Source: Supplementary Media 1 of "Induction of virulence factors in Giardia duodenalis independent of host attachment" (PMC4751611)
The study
The authors incubate Giardia trophozoites (isolate BRIS/95/HEPU/2041) with HT-29 human intestinal epithelial cells, or with the cell-free medium those cells have conditioned, count free and attached parasites, and compare their proteins by quantitative mass spectrometry.

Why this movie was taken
It belongs to the adherence assay in culture flasks without host cells. Two panels are side by side, labelled at the start: left, Control (serum-free DMEM); right, Host Soluble Factors (filtered serum-free DMEM in which confluent HT-29 monolayers had been kept for 20 h). The cells filmed are trophozoites at the flask wall; no HT-29 cells are present in this part of the assay. No fluorescent marker is described, so colours report nothing specific. This first round of the assay lasted 6 h at 37 °C, but when in it the movie was taken, the frame interval and the scale are not stated.

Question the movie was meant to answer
Do trophozoites at the flask wall differ in number, position or movement between control medium and medium containing host soluble factors?

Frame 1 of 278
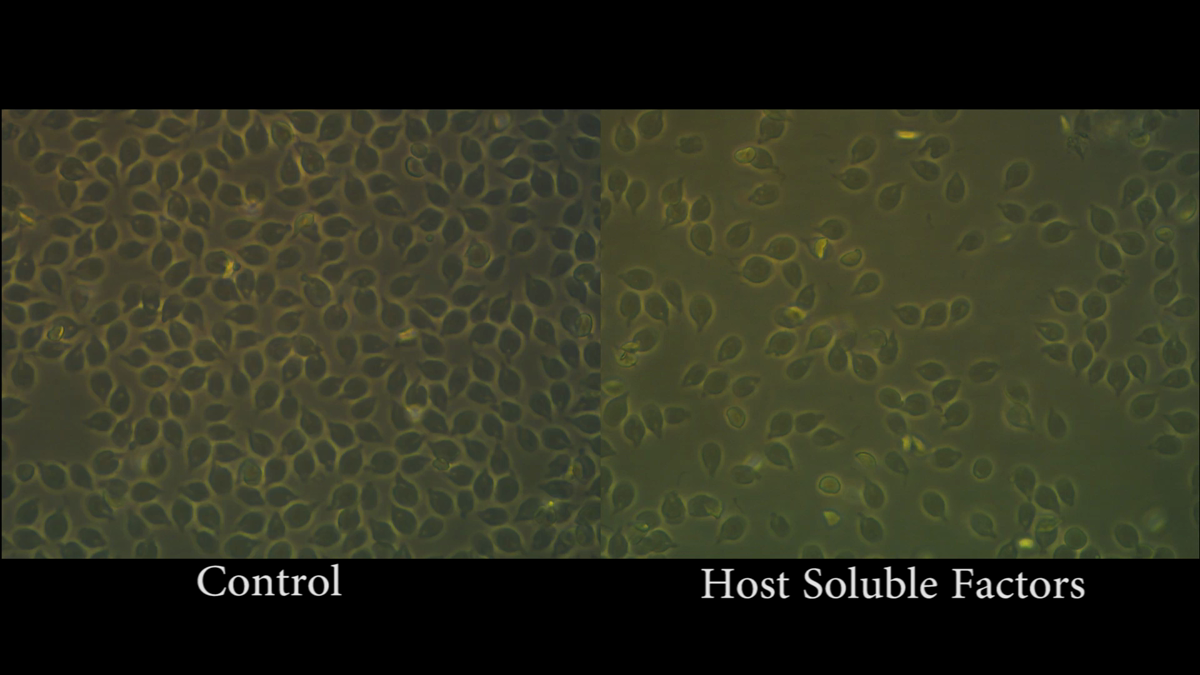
Giardia trophozoites are flagellated parasites that live by holding onto the gut lining without invading it, and here the flask wall stands in for that surface. Each cell is a flattened teardrop, broad in front and tapering to a tail. From other work, a microtubule-built ventral disc under the broad end grips the surface, probably largely by suction, while four pairs of flagella drive swimming and help the cell settle and position itself. Holding on keeps the parasite from being swept away by gut flow. The experiment asks whether secretions from HT-29 cells, without the cells themselves, change this behaviour.

In control medium, trophozoites already pave the wall almost edge to edge, most lying flat as dark teardrops pointing in all directions, with few bare patches. In host-conditioned medium, perhaps half as many or fewer occupy a similar field, singly or in loose chains and clusters, with open wall between them. Most of these also lie flat, so they can evidently still settle. Scattered refractile, rounded or edge-on cells, present in both media, are probably tilted, loosely held or unattached. Fewer cells could mean weaker attachment, more swimming, cell loss or uneven settling; one still frame cannot separate these or show movement.

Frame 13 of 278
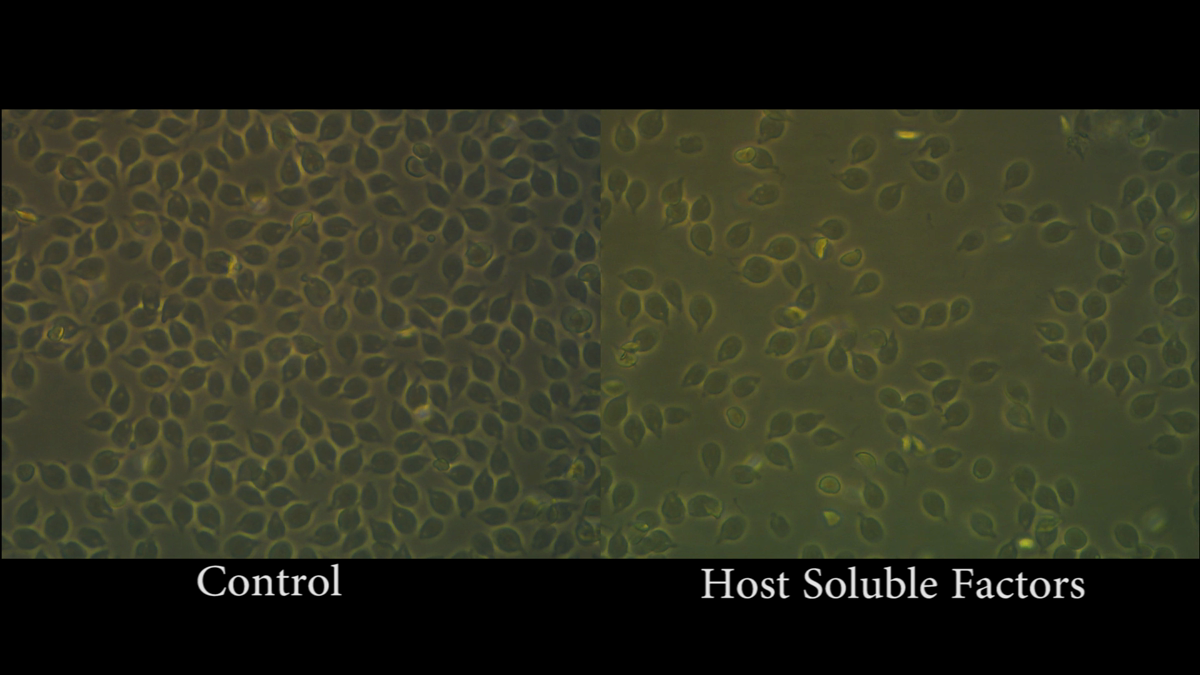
Attached trophozoites are holding their grip in control medium. Every flat, teardrop-shaped cell there keeps its position, its heading and its neighbours across the single step that panel takes, at the end of the interval. A swimming or skating cell would shift against its neighbours, so these cells are probably held by their ventral discs. Flagella may still be beating beneath or beside them, but they are not resolved here. A few loose cells above or within the layer do change: a blurred, refractile one slips a little along its neighbours, and a rounded, face-on one moves into a narrow space between attached cells and tilts.

Host-conditioned medium shows no new image in this interval; even its blurred, out-of-focus cells stay exactly as they were. Its stillness therefore says nothing yet about how firmly its cells hold, or whether any are letting go. The lower attached number there was present from the first frame, so it arose before filming or from uneven settling. The real time between images is unknown.

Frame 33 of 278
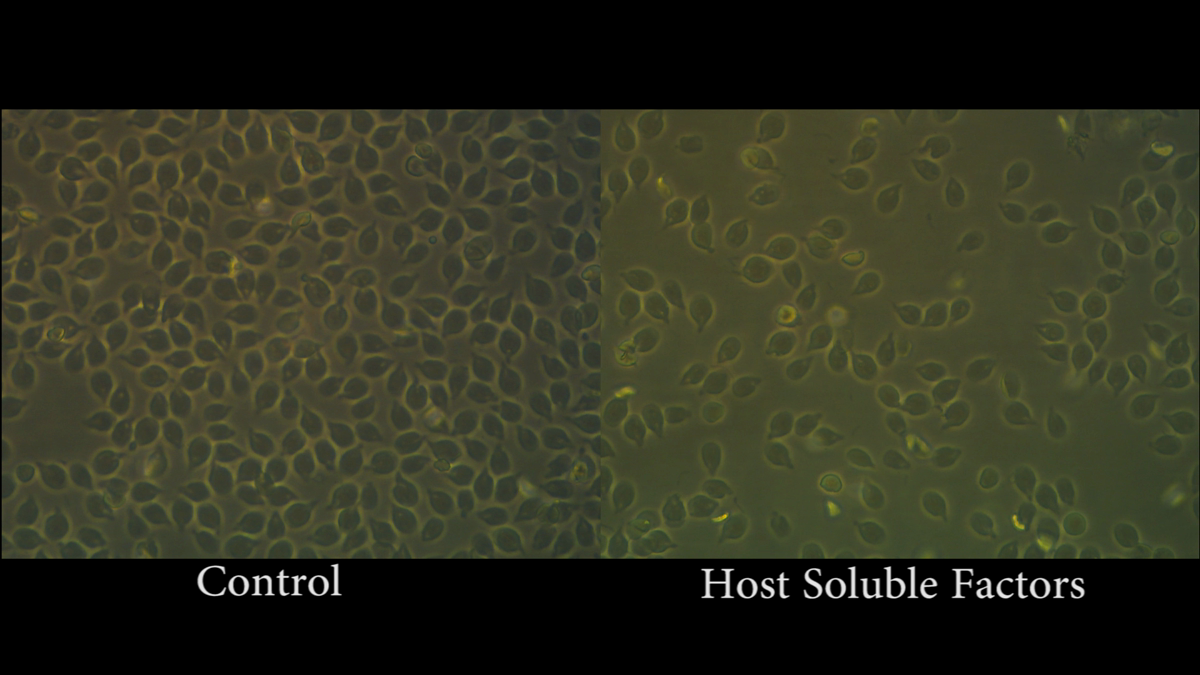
Some flat trophozoites in host-conditioned medium shift along the wall, settle or peel off, while most of their neighbours hold. In the lower part of the field, a flat cell moves about one body length across open wall and comes to rest beside a cluster; near the margin, one of a pair slides about half a body length past its partner. Both stay flat and in focus, which fits skimming, in which the disc rim touches the surface without a complete seal (PMC3150270), though contact is not resolved here.

Over open wall, a tilted crescent opens step by step into a flat teardrop. It is the clearest settling so far. The reverse also happens: a cell overlapping the upper trio turns into a thin refractile edge, as if its disc had let go. A blurred cell passes an attached one and fades without settling, probably swimming, though drift is possible.

Control medium renews its image only once here, against three times in conditioned medium, so its calmer look is not a fair comparison. Its packed layer keeps its places while blurred cells shift above it.

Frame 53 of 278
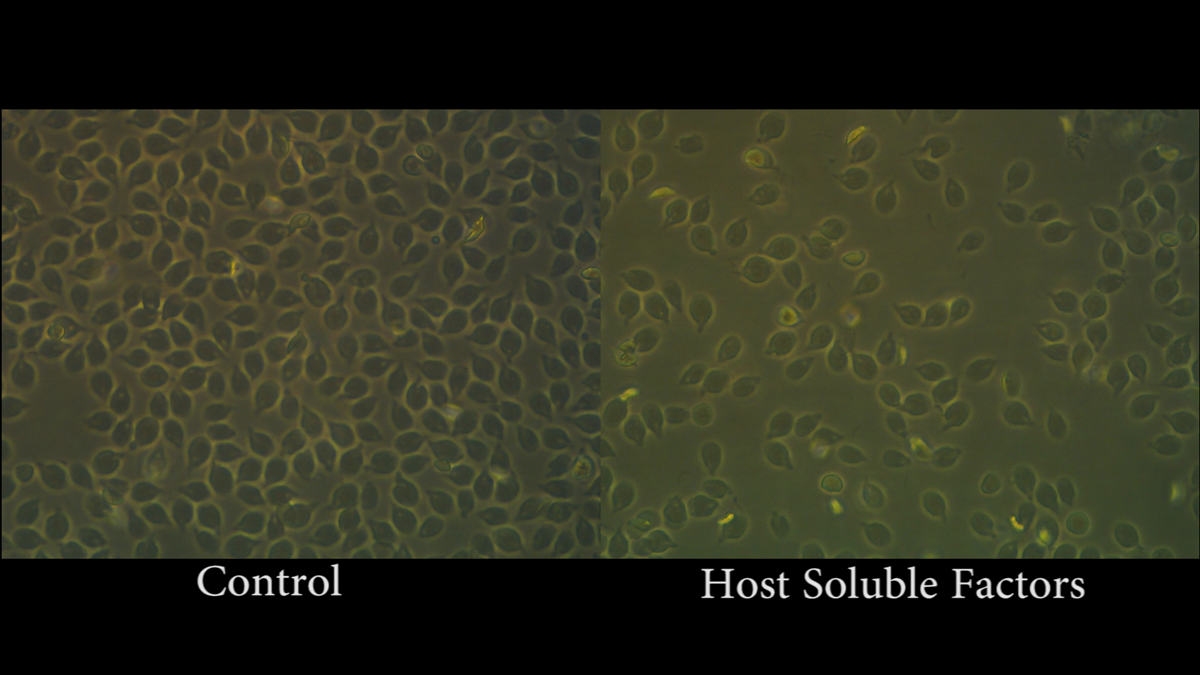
A trophozoite that has just flattened onto the wall in host-conditioned medium is now gliding rather than staying put. The teardrop that had opened from a crescent slides about a third of a body length over open wall and swings its heading, still dark, flat and in focus. That fits skimming on a disc that has not fully sealed, although contact is not resolved. Most other flat cells there hold their places. Near the upper edge of the field, a loose, rounded cell beside an attached pair turns edge-on, so it is a cell rolling beside the pair, not an attached one peeling up.

In control medium, some cells roll and tilt almost on the spot. Within the packed layer, a rounded, face-on cell tips over until it appears as a thin, refractile edge, barely leaving its place, while its flat neighbours hold position. Another out-of-focus cell changes outline above the layer. Such cells have probably lost, or never made, a disc seal and are being turned by their flagella, though beating is not resolved. Loose cells are thus not unique to conditioned medium.

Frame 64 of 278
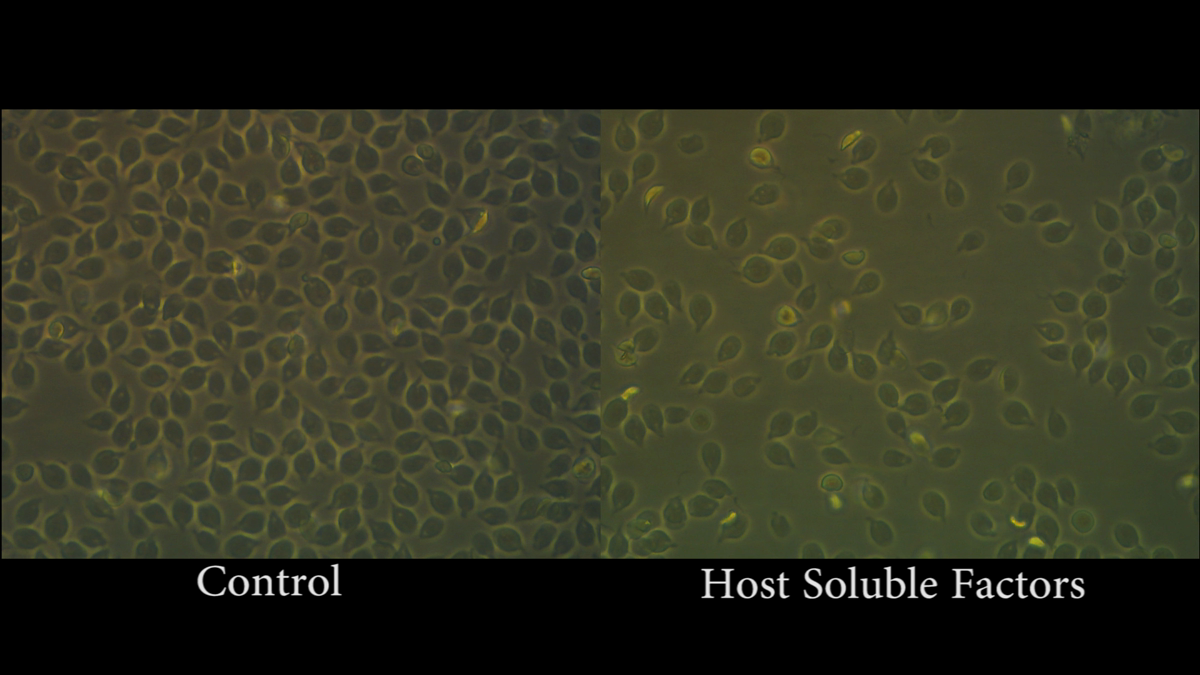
Loose trophozoites keep reorienting at the wall while nearly all attached ones stay put. The exception in host-conditioned medium is the recently flattened cell, which slides about another half body length over open wall toward a group of four without tilting up. In the same step, a bright edge-on cell beside a flat teardrop turns into a faint, thin outline next to it. In a chain of three, the middle position becomes pale and blurred while its two neighbours hold still; either that cell has tilted up or a swimmer now lies over it. Another refractile cell shifts slightly and turns within the lower cluster. In control medium, an edge-on cell within the packed layer broadens into a crescent close to its place.

Short, local turns like these suggest cells pivoting near the surface without a full disc seal, probably driven by flagella, though neither is resolved. Nearly all of this happens in one step at the start, followed by nearly still frames, so it cannot be read as a burst then rest. The difference in attached number is unchanged.

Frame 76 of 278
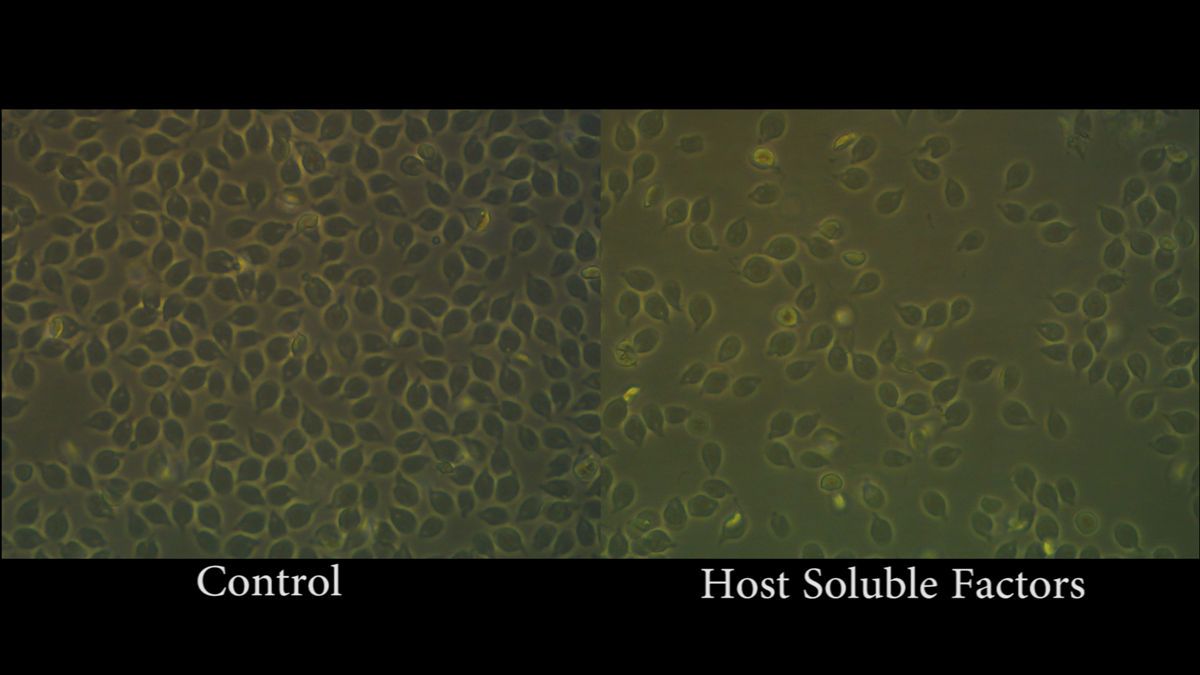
Loose trophozoites are moving over a settled layer in both media. In control medium, blurred bright cells brighten, shift, fade and appear above the packed teardrops, which stay in place. One of them leaves the edge of the layer and lies over the bare gap, out of focus and without settling. Such cells are probably swimmers or drifting cells just off the wall.

In host-conditioned medium, the recently flattened cell glides nearly a whole body length in one step and closes on a group of attached cells, still flat and in focus. It is crossing the wall by skimming or crawling rather than by lifting off, probably with an incomplete disc seal. Nearby, several edge-on cells along the margins and in the lower cluster dim, turn or vanish, and pale round ones sharpen or appear beside attached cells. One flat cell in the upper field swings its tail sideways without leaving its place, which suggests pivoting at the wall, perhaps with a partial disc grip. Open wall stays mostly bare. Real time between steps is unknown, so speeds cannot be given.

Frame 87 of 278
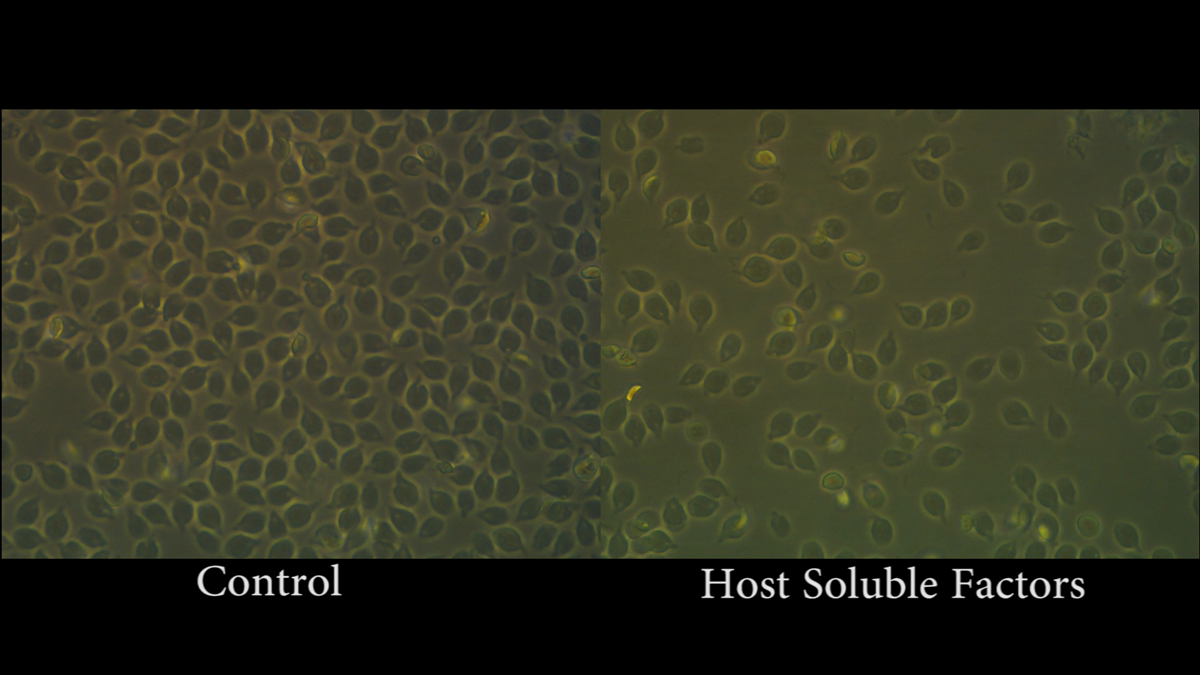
The gliding trophozoite in host-conditioned medium reaches an attached group and stops beside it. Over two successive steps it slides in and comes to lie against the nearest teardrop, remaining flat throughout, so a cell that opened from a tilted crescent has crossed bare wall and joined settled neighbours. This is the best candidate for a cell settling, although its disc contact is not resolved.

Loose cells travel past or turn beside others that hold fast. One out-of-focus cell slips along the edge of an attached cluster in the same direction in both steps, swimming or drifting just off the wall. Next to the central cluster, a thin edge-on cell gives way to a broader outline lying on or against a flat teardrop, as a rolling cell would look. A tilted cell nearby becomes a pale oval but keeps sliding slightly. In the right-hand group, a previously flat cell pales along one side, perhaps beginning to lift.

The control layer does not change at all, not even its loose cells; if that panel is a held image, its stillness cannot be taken as lower motility.

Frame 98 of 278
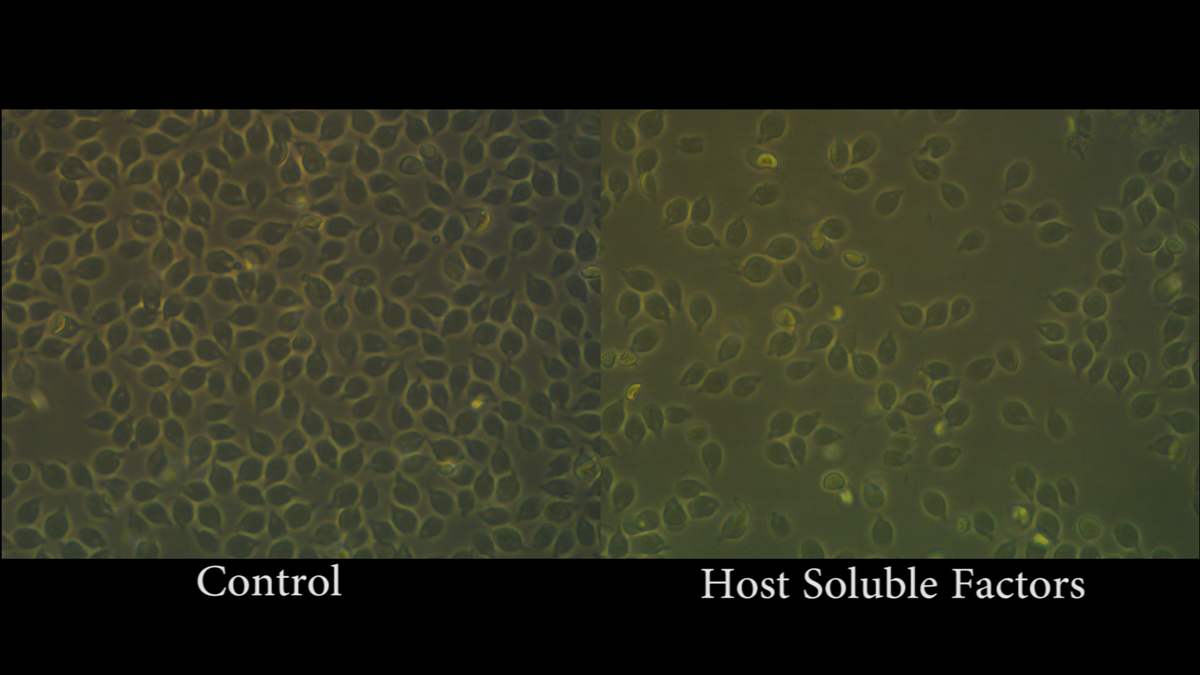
A flat trophozoite in host-conditioned medium is peeling off the wall, while another is packing in. In the right-hand group, the cell that had paled on one side is now a tilted crescent in nearly the same place, as if its disc seal had broken. In the lower left, the cell that glided to an attached group swings nearly upright and fits between its neighbours, so that their bodies meet edge to edge. Gain and loss at the wall are therefore both occurring. A pale, rounded cell beside the central cluster also takes on a flatter outline, and bright cells in the lower cluster shift and turn.

In control medium, an out-of-focus cell continues in a straight line across the bare gap without settling, probably swimming just above it. Other blurred cells fade from above the packed teardrops. An edge-on cell within the layer becomes a dark, flat shape in the same place, as expected if it rolled face-down, though disc contact is not resolved. That panel's stillness in the last interval was thus a held image, not quiet cells.

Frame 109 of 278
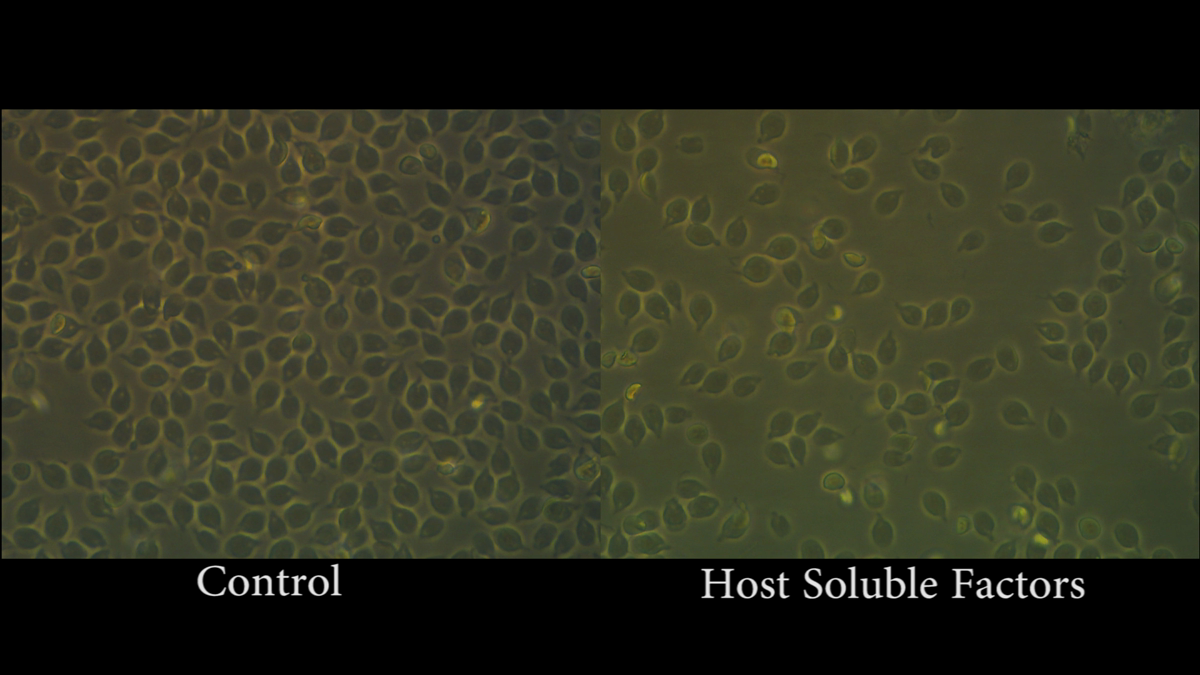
Neither population visibly changes in this interval: attached trophozoites keep their places and headings in both media, and no cell settles, peels off or fills the open wall in host-conditioned medium. Even the loose cells stay exactly as they were. The blurred, bright cell beside the gap in the control layer and the crescent-like, tilted cell near it neither drift nor turn, and the same holds for the bright cells in the lower cluster of the host-conditioned field.

Cells lying off the wall would be expected to drift or swim at least a little, so both panels are probably held images here. This stillness therefore adds no evidence of firmer grip or resting flagella in either medium. The lower attached number in host-conditioned medium persists, with its cause still open.

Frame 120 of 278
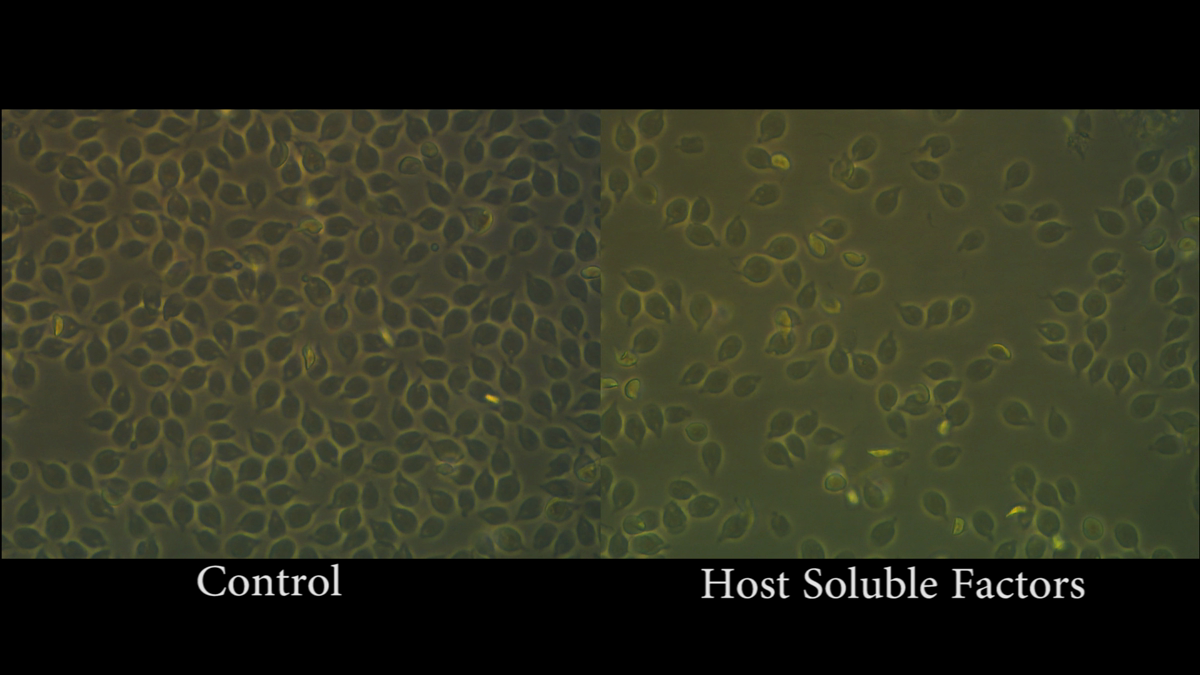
Flattening onto the wall is proving reversible in both media. In host-conditioned medium, the pale oval beside the central groups, once a candidate for settling, tips up into a bright crescent and stays tilted. In control medium, the cell that had rolled face-down within the layer is replaced by an edge-on form beside the same neighbours. Turning flat is thus not enough to hold; a disc seal was probably never completed.

In control medium, the out-of-focus swimmer that crossed the gap comes to lie over an attached cell at its edge, then moves off, leaving a flat teardrop in the same place. The attached cell was apparently not dislodged, and the gap stays empty. Nearby, a tilted crescent-like cell narrows to an edge without travelling.

In conditioned medium, an edge-on cell appears at the field's margin and is later gone, and near the upper edge a bright cell rolls off a flat, dark neighbour that stays. In the right-hand group, next to the cell that peeled up, a flat teardrop begins to slide and turn along the wall without losing its flat look.

